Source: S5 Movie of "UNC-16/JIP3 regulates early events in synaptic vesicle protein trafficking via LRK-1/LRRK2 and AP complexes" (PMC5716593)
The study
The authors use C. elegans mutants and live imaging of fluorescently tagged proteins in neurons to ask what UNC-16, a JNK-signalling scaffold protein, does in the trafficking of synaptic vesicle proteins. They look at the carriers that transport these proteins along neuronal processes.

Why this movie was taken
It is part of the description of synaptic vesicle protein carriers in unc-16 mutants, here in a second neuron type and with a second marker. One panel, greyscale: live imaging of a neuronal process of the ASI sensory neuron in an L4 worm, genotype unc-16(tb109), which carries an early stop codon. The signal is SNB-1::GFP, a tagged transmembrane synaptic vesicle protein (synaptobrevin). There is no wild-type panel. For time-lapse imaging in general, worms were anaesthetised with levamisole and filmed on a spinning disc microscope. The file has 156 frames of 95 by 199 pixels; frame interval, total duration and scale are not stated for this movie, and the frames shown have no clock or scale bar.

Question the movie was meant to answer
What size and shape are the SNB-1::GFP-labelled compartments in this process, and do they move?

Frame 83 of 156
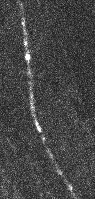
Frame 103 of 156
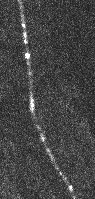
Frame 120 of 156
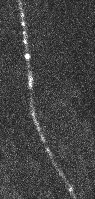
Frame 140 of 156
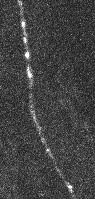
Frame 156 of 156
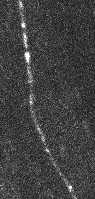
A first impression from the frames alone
Long mobile carrier ends at a parked cluster, which enlarges along the process. Seen: a thin front reaches the cluster near frame 147, the rear draws in afterwards, and by 151 to 156 the cluster is longer and most of the carrier is no longer separate. Small carriers had gone past the same cluster. Inference: this could be fusion, tethering, or a common stopping point such as a microtubule end. If it is fusion, parked compartments in this mutant could grow by taking up whole long carriers. The movie stops too soon to exclude a pause before moving on.

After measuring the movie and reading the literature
Long carrier overlaps parked cluster as film ends
A long moving packet of synaptic protein slides over a parked bright spot in a worm nerve process just as the film stops, and simple overlap of the two is enough to make the spot look longer and brighter.

What cannot be tested comes first: whether protein mixes, and whether the carrier would have come out on the far side. The film ends 10 frames after contact and has one colour. This is one event in one process.

Synaptic vesicle proteins travel in membrane carriers, and unc-16 mutants have unusually long ones. The first reader saw such a carrier reach a parked SNB-1 cluster in ASI and asked whether the cluster grows by absorbing it.

The arrival is real. One continuous track, about 12 pixels long and moving about 1.1 pixels per frame, enters the cluster, with contact at frame 147. By frames 154-156 the object is 11 pixels long against 8.0 +/- 1.0 before, and the cluster window (1168) exceeds every earlier six-frame block (maximum 1104).

Growth does not follow. I pasted the same carrier, unchanged, over earlier images of the cluster and clipped at the display limit. With its centre at pixel 59 this gave a length of 12.3 +/- 0.9 and window sums of 332, 1288 and 294; the real frames 153-155 gave 11 and 369, 1215 and 292. Overlap is enough, apart from about 6% less light in the middle window.

Other encounters favour passage. In this film the carrier moved on from 4 of 4 fainter puncta after 16-28 frames of overlap, compared with 8 here. In S4, the same allele in another neuron with another marker, a carrier crossed a bright cluster and came out 12-16 pixels long, the cluster returning to its earlier level; a second was starting to appear on the far side at the end. One carrier in S6 and one in S7 (unc-101) also pass.

Several results go the other way. The rear edge is at 63 in the last three frames. A free fit prefers a short remnant. One crossed punctum, p198, was brighter afterwards, although an unvisited punctum rose too. Two S7 tracks reach a cluster with no exit seen, though that cluster did not brighten.

By inference, transit or a short pause cut off by the end of filming is most likely (75%), a longer stop next (17%), fusion unlikely (5%), artefact 3%.

The text passages and ten figures that I opened do not report the encounter; Methods exclude regions overlapping stationary particles. Pausing where other vesicles sit is already in print (PMC3103415), as is pausing at microtubule ends. What remains is one unfinished example.

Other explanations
1. Longer stop at a pause site (crowding, microtubule end, tethering) without mixing: about 17%. For: one stall seen earlier; rear edge static for 3 frames; two S7 tracks without exit. Against: 3 frames is too short to call a stop.
2. Fusion or uptake: about 5%. For: light adds in the cluster window and the far side does not rise; p198 was brighter afterwards; S7 tracks vanish at a cluster. Against: overlap alone gives the same picture; S4 passage in the same allele; S7's cluster did not gain light after the two arrivals (1751, 1791, 1766, 1694, 1632). Mixing is untestable with one colour and a saturated core.
3. Artefact: about 3%. Cluster wobbles 1-2 px at frames 139-148, but one continuous track enters it. Saturation distorts the merged object.

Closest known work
Nearest: PMC3103415 (passages read): synaptic vesicle and active zone protein carriers share pause sites; 57.8% of vesicle carriers that met a site paused. Same: a moving carrier stopping where another sits. Different: cultured neurons, ordinary carriers.
PMC7873188 (passages read): C. elegans vesicle precursors pause at microtubule ends, then continue.
PMC6823667 (review, passages read): stationary cargo impedes moving cargo, citing Sood 2018; lists Che 2016 on slowing at stationary organelles. Those two were not opened.
PMC11081264 (passages read): same group; length again measured away from stationary particles.
PMC5716593 (source): long carriers, not this encounter.
Left as new: only one unfinished example with a long carrier in unc-16 ASI; no new mechanism.

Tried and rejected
Fluorescence conservation as a fusion test: overlap and fusion give the same sum. Template fit: free fit favours a short remnant, but assumes no clipping; replaced by the clipped overlay. Far-side emergence: insensitive until the centre passes ~53. 'Pauses at every punctum': only one true stall, frames 124-131. Carrier brightness as a test of loss: bleach-corrected excess varies 560-1113 in free running, too noisy. 'No punctum gained': withdrawn, because p198 rose. 'About the same length' in all other movies: S6 width was 12-21 px in six samples and 3 px in two taken near parked lines; the S7 carrier was 4-9 px wide before and 4-7 after, so kept as measured for S4 only.

